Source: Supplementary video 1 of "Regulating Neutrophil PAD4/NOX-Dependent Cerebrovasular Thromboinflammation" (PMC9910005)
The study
The authors ask what two neutrophil enzymes, PAD4 and NADPH oxidase (NOX), do in clotting inside small brain vessels. They use inhibitors on human neutrophils and in living control (C57BL/6) and sickle cell transgenic mice.

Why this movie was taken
It is the control-mouse arteriole example of the light/dye thrombosis model. An anaesthetised mouse with an open-window craniotomy receives intravenous FITC-dextran (150 kDa), a green fluorescent dye that circulates in the blood and is shown here as white on black. After 10 min of circulation, about 100 µm of vessel length is exposed to continuous xenon epi-illumination, which both excites the dye and injures the vessel. Single panel, fluorescence intravital microscopy. The burned-in timer runs from 00:00:00 to 00:21:20, matching the wall clock (13:38:47 to 14:00:07); many file frames are repeats. No scale bar. Whether this mouse received vehicle (saline) is not stated. Matching this file to the legend rests on its number; no label in the frames names the vessel.

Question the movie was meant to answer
Does anything change inside the illuminated arteriole and in its blood flow during light exposure, and if so, when and where?

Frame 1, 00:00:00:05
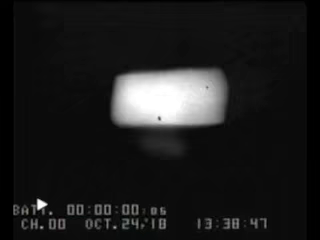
The system is a small artery on the brain surface of a living mouse: a single sheet of endothelial cells wrapped in smooth muscle, carrying plasma, red cells, platelets and leukocytes. Healthy endothelium keeps platelets quiet by releasing nitric oxide and prostacyclin and by displaying anticoagulant molecules, while fast arteriolar flow sweeps activated clotting factors away. The 150 kDa FITC-dextran is too large to cross an intact wall readily, so it marks plasma, and blood cells or a thrombus that exclude it should appear dark. In this model, exciting the dye generates reactive oxygen species that injure the endothelium, so platelets adhere and aggregate. The study asks how neutrophil PAD4 and NOX contribute; this control vessel gives the baseline.

At 5 frames into the timer, the exposed segment is filled with dye-bearing plasma and shows no recognisable thrombus: the signal is nearly uniform and close to saturation in the centre, which could hide small adherent platelets. The lit block's squared ends are probably set by the illumination aperture, and its long sides may be the vessel walls, though I cannot confirm that here. The two sharp dark specks could be debris or cells; whether they stay put will tell. Flow cannot be judged from one still.

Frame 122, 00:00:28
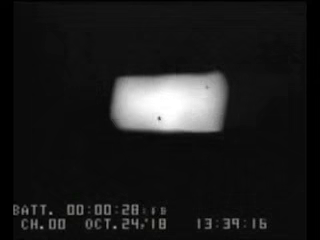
The endothelium has now had about half a minute of light exposure, and the arteriole still carries a continuous column of dye-bearing plasma with no dark, dye-excluding mass along either wall. Oxidants are probably already forming and stressing the endothelium, but any early platelet adhesion is too small to see or is hidden by near-saturation. An unbroken column does not prove that blood is moving.

The lumen keeps roughly the same width, so there is no sign of constriction or dilation. Instead, both long edges shift together, slightly one way by 10 s and then back past their starting position between 14 and 18 s, while the squared ends hold still. That supports the long edges being the vessel walls and the ends the aperture; brain movement or a stage adjustment could explain the shift. The two specks do not move with the vessel, so they are probably debris in the optics, not cells. The faint glow beside the vessel fades rather than grows, which argues against accumulating dye leakage.

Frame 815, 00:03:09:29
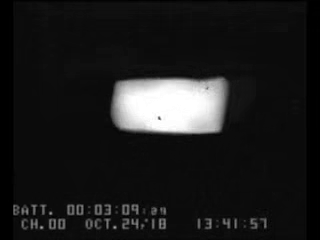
After three minutes of light exposure the arteriole is still open to dye-bearing plasma, with no clear thrombus. The endothelium is probably under growing oxidant stress, and small platelet clusters may be attaching and breaking away, but I cannot show that here. Both edges turn ragged and blurred at about 1:49 and 2:43, with a dim fringe along one wall, then sharpen again. Because both walls and one end soften together, tissue movement or a focus change explains this better than clots that form and embolise.

A shallow notch in the wall nearest the smaller speck is the one place to watch. A lasting, enlarging dark mass there would suggest adherent platelets. The lumen is perhaps slightly narrower than at 28 s, too little to claim vasoconstriction.

The saturated core has widened, which could reflect camera gain, focus or altered blood-cell content; it hides more of any small aggregate. No glow spreads into the surrounding tissue to suggest marked dye leakage, and flow remains unreadable. The two specks stay put, again favouring debris.

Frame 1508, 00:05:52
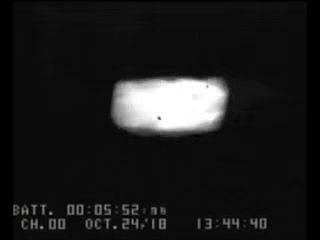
Between about 4:18 and 5:00 of light exposure, the arteriole passes from hidden endothelial injury to visible aggregation, which this model scores as onset (PMC7697101). A faint patch dims one end of the lit segment at 4:18 and again at 4:28, a small separate body shows in the lumen at 4:46, and at 4:58 an oval body partly excludes the dye near the wall opposite the smaller speck. If the segment is about 100 µm long, that body is roughly 15 µm across, too large for a single platelet and more like a cluster, perhaps with trapped leukocytes. It looks grey rather than black, probably because plasma still lies above or below it.

The aggregates also travel. The oval body appears about 14 µm nearer that end two seconds later and is gone by 5:03. From 5:26 to 5:43 a mass on the speck-side wall slides roughly 35 µm to the same end, at about 2 µm/s, and has largely cleared by 5:45. Flow therefore probably runs toward this end, making it the downstream end, with loosely bound platelets dragged along the wall before being lost as emboli. Departure itself would happen beyond the lit segment, so I cannot see it.

The lumen is still open at 5:52. Uneven dim fringes along both walls could be thin platelet layers, wall movement or blur.

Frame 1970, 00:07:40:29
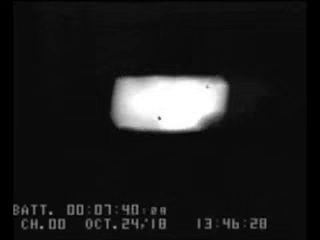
The injured arteriole is in a cycle in which probable platelet aggregates build on the wall, slide toward the affected end and are lost. A mass indents the wall beside the smaller speck at 6:09, near the earlier notch, and fades by 6:46. On the opposite wall a broader mass grows from 6:34, and between 6:37 and 6:41 its trailing edge moves about 16 µm toward the end of the segment, roughly 3 µm/s if the segment is 100 µm; it has nearly gone by 6:44. By 7:21 the corner near the speck is dark, but it refills with plasma by 7:40 as a denser mass, roughly 20 by 13 µm, builds on the opposite wall.

Movement is repeatedly toward this one end, supporting the idea that it is downstream. ADP, thromboxane and thrombin carried from the rest of the injured wall would build up there, and drifting clusters could add to growth. The other end stays comparatively clear, which argues against whole-field defocus. Shear probably drags and breaks weakly bound platelets loose; local wall contraction is less likely, given the travelling masses and rapid switching of sites. Most of the lumen stays open.

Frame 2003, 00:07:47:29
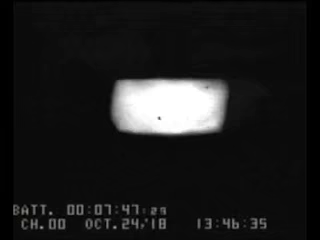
The arteriole sheds the dense mass on the wall opposite the smaller speck, so this aggregate was not yet a stable plug. Its site goes from nearly black at 7:40 to mottled grey at 7:42, is mostly refilled by 7:44, and carries dye-bearing plasma right up to the wall at 7:47. Loss over a few seconds is too fast for fibrin digestion by plasmin, which usually takes minutes. Weakly linked platelets, with little fibrin, were probably pulled away by shear. The grey stage suggests thinning or piecemeal loss, but I see no fragment leave, so embolisation remains an inference.

Both walls shift together by only about 2–3 µm, if the lit segment is 100 µm, with little change in width; that is too little to explain the loss of a mass 13 µm deep.

Shading beside the smaller speck strengthens at 7:44 and is only faint by 7:47, perhaps another brief cluster. The vessel is open again, although its endothelium is probably still injured and able to recruit platelets.

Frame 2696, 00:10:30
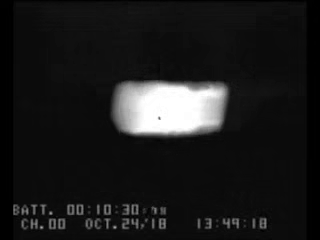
The arteriole keeps forming and losing aggregates, and the same injured stretch of wall recruits them again within about 15 seconds. On the wall opposite the smaller speck, where the mass washed out by 7:47, a dye-excluding fringe is back by about 8:02. A wedge there at 8:31 has mostly gone two seconds later, a dark lobe at 9:13 has nearly cleared by 9:22, and a lobed mass is present again at 10:02. Residual platelets, exposed matrix or activated endothelium probably keep this site sticky, while shear strips each new layer; material still shifts mainly toward the same end of the segment.

At 9:08 a grey veil also crosses much of the lumen at that end, after a smaller patch shows in mid-lumen at 9:04; it has mostly cleared by 9:11. A loose clump passing through would explain this, with plasma above or below it. By 10:30 a darker mass, roughly 20 by 7 µm if the segment is 100 µm, sits beside the smaller speck, facing a thinner remnant across the lumen. Both walls are now affected together, yet a wide central channel stays open. The smooth dimming at the other end has no defined edge, so it may be illumination or focus.

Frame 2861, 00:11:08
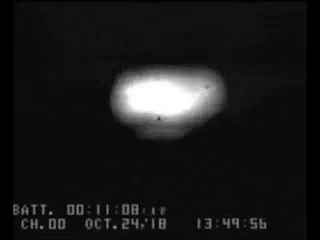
Aggregates now form on both walls at once and squeeze the arteriole's plasma channel at the affected end, but they are still too unstable to close it. By 10:42, opposing masses cut the bright channel there to roughly half the lumen width. The build-up is probably feeding itself: bound platelets release ADP and thromboxane, and narrowing raises local shear, which favours von Willebrand factor-mediated capture but also tears clusters away. Beside the smaller speck, a mass about 14 µm deep, if the segment is 100 µm, is present at 10:54 and mostly replaced by plasma at 11:01, while grey material thickens again on the opposite wall. The sites therefore turn over independently, which argues against simple vasoconstriction.

At 11:08 the vessel blurs and shifts sideways while both specks stay sharp and fixed, so tissue movement or refocusing is likelier than sudden dye leakage. Thrombus size and wall integrity cannot be judged at that moment.

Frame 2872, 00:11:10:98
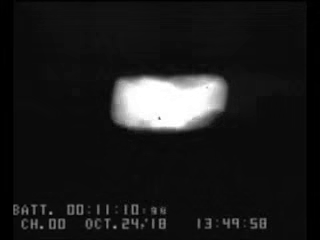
The arteriole comes through the blurred moment still open, with aggregates on both walls of the affected end, so the injured endothelium is still holding platelets there. Once the vessel is sharp again, a grey wedge about 10 µm deep, if the segment is 100 µm, indents the wall beside the smaller speck, and a longer, darker wedge cuts off the opposite corner. Plasma fills a channel between them of roughly 60% of the lumen width. The wedge beside the speck may be new growth since 11:01 or material the blur hid, and its grey tone suggests plasma still lies above or below it.

The glow outside the wall at 11:08 vanishes within three seconds. Leaked 150 kDa dextran would not clear from tissue that fast, so this supports movement or refocusing over barrier failure. Faint shading along the wall at the other end could be a thin platelet layer, but it has no clear edge. Flow remains unreadable.

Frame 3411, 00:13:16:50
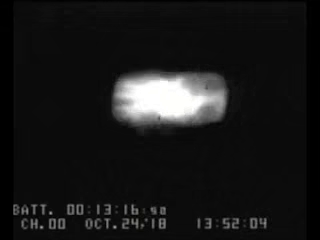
The arteriole's affected end is repeatedly narrowed as new masses arrive or grow, and platelet recruitment now briefly outpaces loss. Turnover remains fast: the corner opposite the smaller speck is filled at 11:31 and 11:50, nearly clear at 11:38, heavily filled from 12:15 to 12:27 and largely open again at 13:00. On the speck-side wall a mass that appears past mid-segment at 11:50 grows and moves toward the end by 12:04, and another does the same from 13:09 to 13:18, at about 2 µm/s if the segment is 100 µm. These tracks fit platelet aggregates that grow while being dragged downstream.

At 13:16 rounded masses occupy both walls: about 40 by 20 µm around the speck and 24 by 15 µm opposite. They leave a plasma channel roughly a fifth to a quarter of the lumen width. The walls stay about as far apart, so this is filling rather than constriction.

The other end, probably upstream, has shown dark axial streaks on and off since about 12:20. A red-cell-rich central stream or held aggregates could cause them, and blur may exaggerate them. A faint glow beyond the wall comes with blurring, so tissue movement is likelier than dye leakage.

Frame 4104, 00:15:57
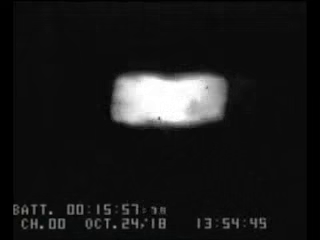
The arteriole goes through several rounds of near-obstruction and reopening, so platelet capture is strong but the aggregates still don't consolidate. By 14:09 grey material lines the wall opposite the speck while the speck side has thinned. At 14:19 a rounded mass stands on the speck-side wall, and by 14:23, nearer the segment's end, it faces a second one that leaves almost no bright channel. At 14:38 the mass opposite the smaller speck is about 38 by 23 µm if the segment is 100 µm. Its grey tone suggests some plasma above or below it, so I would not call it occlusion.

The bulk then switches walls: by 15:04 it surrounds the speck, and by 15:57 that side is clear, leaving a smaller lobed mass opposite. A speck-side mass sliding off between 15:35 and 15:47, at about 1.6 µm/s, shows how: aggregates are carried toward the end as others form behind them.

From about 14:00 the speck-side wall is indented near mid-segment, with a second indentation opposite from about 14:20. The outer outline there narrows by about a tenth from its earlier width, so firm mural platelets, local contraction or both could cause this waist. The glow beyond the wall flickers with blurring, favouring movement over leakage. Axial streaks persist at the other end, and moving masses argue against stasis.

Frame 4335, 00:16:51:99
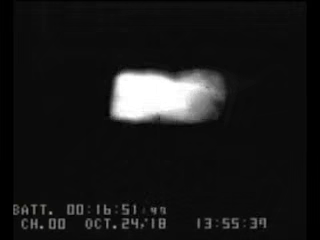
The arteriole's affected end returns to near-obstruction as aggregates rebuild on both walls, so the injured endothelium still recruits platelets faster than flow clears them for a time. Opposite the smaller speck, a dark wedge cuts off the corner at 16:07 but is gone by 16:16. Grey material then rebuilds there by 16:35, softens at 16:44, and by 16:51 forms a rounded mass about 32 by 25 µm, if the segment is 100 µm. The speck side, clear at 15:57, also greys between 16:44 and 16:51, so the bright plasma tapers to a narrow tongue. The grey tone suggests some plasma remains around the masses; full occlusion is not shown.

The two facing mid-segment indentations persist, making a waist in the bright plasma roughly a quarter narrower than the clear end. Their stability contrasts with the shifting masses, so firmer mural platelets or focal smooth-muscle contraction are both possible.

Axial streaks continue at the other end until about 16:43, then disappear as that end becomes more evenly bright. If they are red cells entering along the centre, their loss would fit slower inflow past a blocking mass. Stronger saturation could also hide them, so this is a hint, not a flow measurement.

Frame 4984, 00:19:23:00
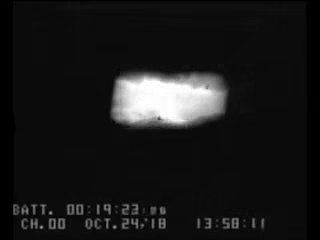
The arteriole comes closest yet to occlusion, then reopens, so even a dense aggregate held for about half a minute is not anchored well enough to last. From 16:58 to 17:28 dark material fills most of the affected end, and at 17:17 a nearly black mass, about 30 µm across if the segment is 100 µm, leaves a dim arc of plasma along the speck-side wall. Packed platelets, perhaps with trapped red cells, would exclude dye this strongly. By 17:42 plasma again reaches the segment's end, and grey aggregates regrow and thin through 18:59.

By 19:23 the pattern is different: a grey layer up to about 14 µm deep lines the speck-side wall for over half the segment, leaving a channel of roughly half the lumen at that end. The formerly clear end also has fringes on both walls, so wall deposits may be spreading, though wall movement could contribute.

A faint patch outside the opposite wall is visible from about 16:58 to 17:28. It lies where a similar glow was seen at the very start, before injury could have opened the wall, so a neighbouring or out-of-focus structure is likelier than leaked dye. After 18:59 the waist flattens on the speck side while its opposite indentation stays; contraction remains unproven.

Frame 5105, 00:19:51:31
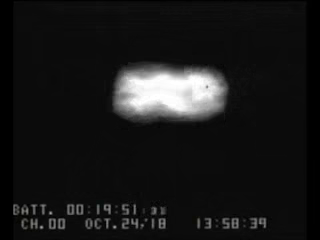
The injured arteriole loses the long grey layer from its speck-side wall, so even this broad deposit was not a stable thrombus. The layer persists to about 19:37, thins at 19:41, and by 19:46 is mainly a dark corner wedge. By 19:51 plasma surrounds the smaller speck. Progressive thinning fits shear stripping loosely bound platelets, though I see no fragment leave. Opposite, the wedge that darkens by 19:27 also fades over the next several seconds, so the two walls still turn over separately.

In the last five seconds the bright core becomes wavy and pinched mid-segment, to roughly 22 µm if the segment is 100 µm, while the vessel's outer limits do not draw in. That weakens my contraction idea for the waist; wall-lining platelets fit better. However, the vessel also shifts by about 5–7 µm and blurs while the smaller speck stays sharp, so movement or refocusing may exaggerate these fringes. The lumen is open, but flow remains unreadable.

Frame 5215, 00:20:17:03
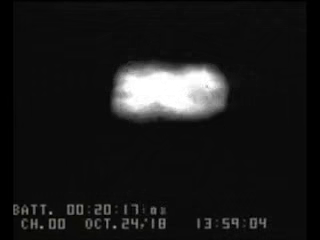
The arteriole still forms and loses aggregates at its affected end, but recent material sits partly in the lumen as well as along the walls. A patchy grey body appears there at 19:55. By 20:00 wedges cut both corners, leaving a dim channel about half the lumen width. The speck-side wedge is gone by 20:05, and the shading then rearranges every few seconds. By 20:17 a grey patch about 29 by 15 µm, if the segment is 100 µm, lies between the smaller speck and the opposite wall. Dye dims only partly there, so it is probably a loose platelet cluster, perhaps attached above or below the focal plane, rather than a plug.

The mid-segment waist, by contrast, holds its place on both walls throughout, with the outer limits steady. Firmer mural platelets, probably with some fibrin, fit this best, though lasting defocus remains possible. A dark axial streak also persists at the other end, like those present before the obstruction at 16:58. It could be a red-cell-rich central stream entering an open vessel or a held aggregate; it does not show stasis.

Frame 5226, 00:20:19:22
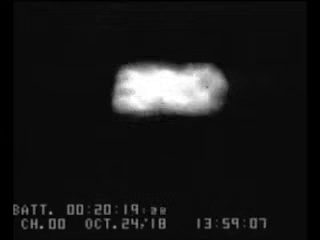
The arteriole replaces one loose aggregate with another at its affected end within about two seconds, another turnover rather than a step towards a stable plug. The grey patch between the smaller speck and the opposite wall largely gives way to dye-bearing plasma, while a new patch, roughly 15 µm across if the segment is 100 µm, dims the plasma on the speck-side half of the lumen. The same clump could have swung across on a tether, or one could have washed away as another lodged. The thinner grey shading around it, reaching the segment's end, suggests platelets above or below plasma; the end is not occluded.

The whole vessel shifts about 2–3 µm towards the speck-side wall while the speck stays fixed. The waist and the axial streak at the other end travel with it, so neither is an optical shadow. Firm mural material fits the waist; the streak could equally be a stream of red cells. The outer width looks slightly smaller, but the edges are sharper, so constriction isn't shown.

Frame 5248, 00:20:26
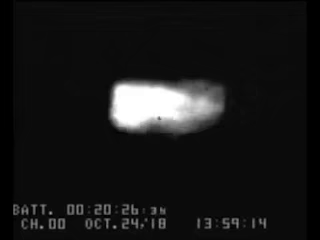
The injured arteriole swings back towards near-obstruction as aggregates rebuild on both walls of its affected end within about five seconds. At 20:21 that end holds mostly plasma, dimmer towards the segment's end, with one dark corner wedge opposite the smaller speck. By 20:24 a grey body dims the mid-lumen. By 20:26 that body has partly cleared, but grey layers roughly 13–15 µm deep, if the segment is 100 µm, line both walls, leaving a dim plasma tongue about a third of the lumen wide. This order fits a loose clump passing or breaking up while platelets gather on the walls, although I can't trace material from one place to the other. Some dye still reaches the end, so occlusion isn't shown.

Before 20:21 the whole vessel shifts sideways about 15 µm with little change in width, so this is movement or repositioning, not vasomotion. The mid-segment waist moves with it, again favouring anchored material. The axial streak at the other end is nearly absent at 20:21, faint at 20:24 and gone at 20:26, as it was during the obstruction after 16:46. Fewer red cells entering slowing flow could explain that, though stronger saturation could hide them.

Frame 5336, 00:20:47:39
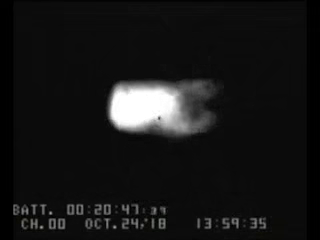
The arteriole approaches occlusion at its affected end again, this time with a dense aggregate in mid-lumen rather than only along the walls. From 20:26 to 20:40 grey layers persist on both walls, and the plasma tongue between them narrows and tilts toward the smaller speck. By 20:42 that tongue has broken into mottled grey, and at 20:47 a dark body about 28 by 16 µm, if the segment is 100 µm, occupies its place. Dim plasma remains on either side along the walls, and the segment's end is largely dark.

The slow narrowing followed by change within five seconds suggests that a clump lodged in the narrowed channel, or that clusters bridged across it; packed platelets, perhaps with trapped red cells, would exclude dye this way. Attachment above or below the focal plane is also possible. Plasma probably still passes around it, but flow remains unreadable.

The waist's indentation opposite the speck-side wall persists, again fitting firmer mural material. The faint bulge outside that wall largely fades by 20:47, giving no sign of lasting leakage.

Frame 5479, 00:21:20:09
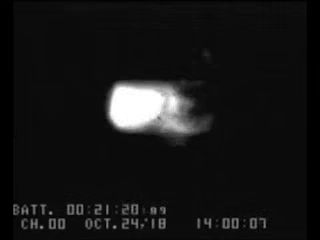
The arteriole holds a dense aggregate in its affected end for the last half minute of the movie, slightly longer than the obstruction of 16:58–17:28 that reopened. It darkens and widens to about 25 by 28 µm by 21:13, if the segment is 100 µm, while the plasma strip along the smaller speck's wall thins to a thread and the bright core retreats about 10 µm. Tighter platelet packing, thrombin and early fibrin could explain this hold, but the earlier reopening makes permanence uncertain.

Aggregates no longer slide toward the segment's end as they did through most of the movie; the mass changes shape in place. That fits stalled flow. At 21:20 dim plasma fingers reach into the mass, and a wider strip remains along the wall opposite the smaller speck, so complete occlusion isn't shown and flow itself stays unmeasured.

A bulge of glow outside the wall opposite the smaller speck strengthens from 20:52 and weakens by 21:20. It overlaps the place where glow was seen at the start and again at 17:17, so a side branch or out-of-focus structure fits better than new leakage, though leakage isn't excluded.

Over 21 minutes, the arteriole moves from open lumen to repeated unstable aggregation and near-occlusion; this recording cannot separate out PAD4 or NOX effects.

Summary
Exciting the circulating dye generates oxidants that should injure the arteriole's endothelium, so that it stops repelling platelets and begins to capture them. Plasma carries the dye, and packed cells exclude it. For about 4.3 minutes the lumen stays open, with only ambiguous fringes. Faint dye-excluding patches appear at one end of the lit segment at 4:18 and 4:28, and distinct bodies, probably platelet aggregates, follow from 4:46. They grow on the walls, slide toward that end at about 2–3 µm/s (if the segment is 100 µm) and are lost, sometimes within seconds. At 7:47 that end has refilled. Recruitment then outpaces loss for longer: masses on both walls narrow the channel to about a quarter at 13:16. Near-obstructions follow at 14:23, 14:38 and 16:51, and the densest, from 16:58 to 17:28, still reopens. From 20:42 a mid-lumen mass builds and holds to the end at 21:20.

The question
Largely answered for the lumen. It is evenly filled at 0:00, first shows aggregates at about 4:18, is heavily filled by 13:16 and is most obstructed from 20:48 to the end. The change centres on the end nearest the smaller speck, where the final frame shows the bright plasma column stopping near mid-segment. The walls do not draw in enough to explain this, although a mid-segment waist forms from about 14:00; filling fits better than constriction.

Flow is only partly answered. The one-way sliding of aggregates until about 20:18 implies flow toward the affected end, and its absence in the last 50 seconds fits a stall. The authors' legend for Video 1 describes complete cessation of flow, but saturated plasma offers no trackable cells and dim plasma remains in the final frame, so these frames alone do not prove it. In the same model, non-sickle arterioles stopped at 33.2 ± 1.8 min on average (PMC7697101). Platelets, vessel type and treatment are unlabelled here.

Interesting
First, aggregation favours the probable downstream end of an apparently evenly lit segment. ADP, thromboxane and thrombin carried downstream, plus clusters dragged from mid-segment, could cause this; so could uneven light or a nearby branch. I am fairly confident of the sliding, less so of the cause. Labelled red cells would confirm flow direction; shifting the aperture along the vessel would test the alternatives.

Second, aggregates turn over for about 16 minutes, and one mass that held for some 30 seconds was still lost. The final mass lasts only slightly longer, so maturation into a fibrin- or neutrophil-DNA-reinforced clot is possible but not shown. A longer recording with platelets, fibrin, neutrophils and extracellular DNA labelled, plus thrombin inhibition or DNase, would test it.

Third, a glow outside one wall returns as obstruction deepens, yet it overlaps the place where glow was already present at 0:00. A side branch or out-of-focus structure is therefore likelier than barrier failure. Z-stacks, a wall label and a second tracer injected afterwards would distinguish these.

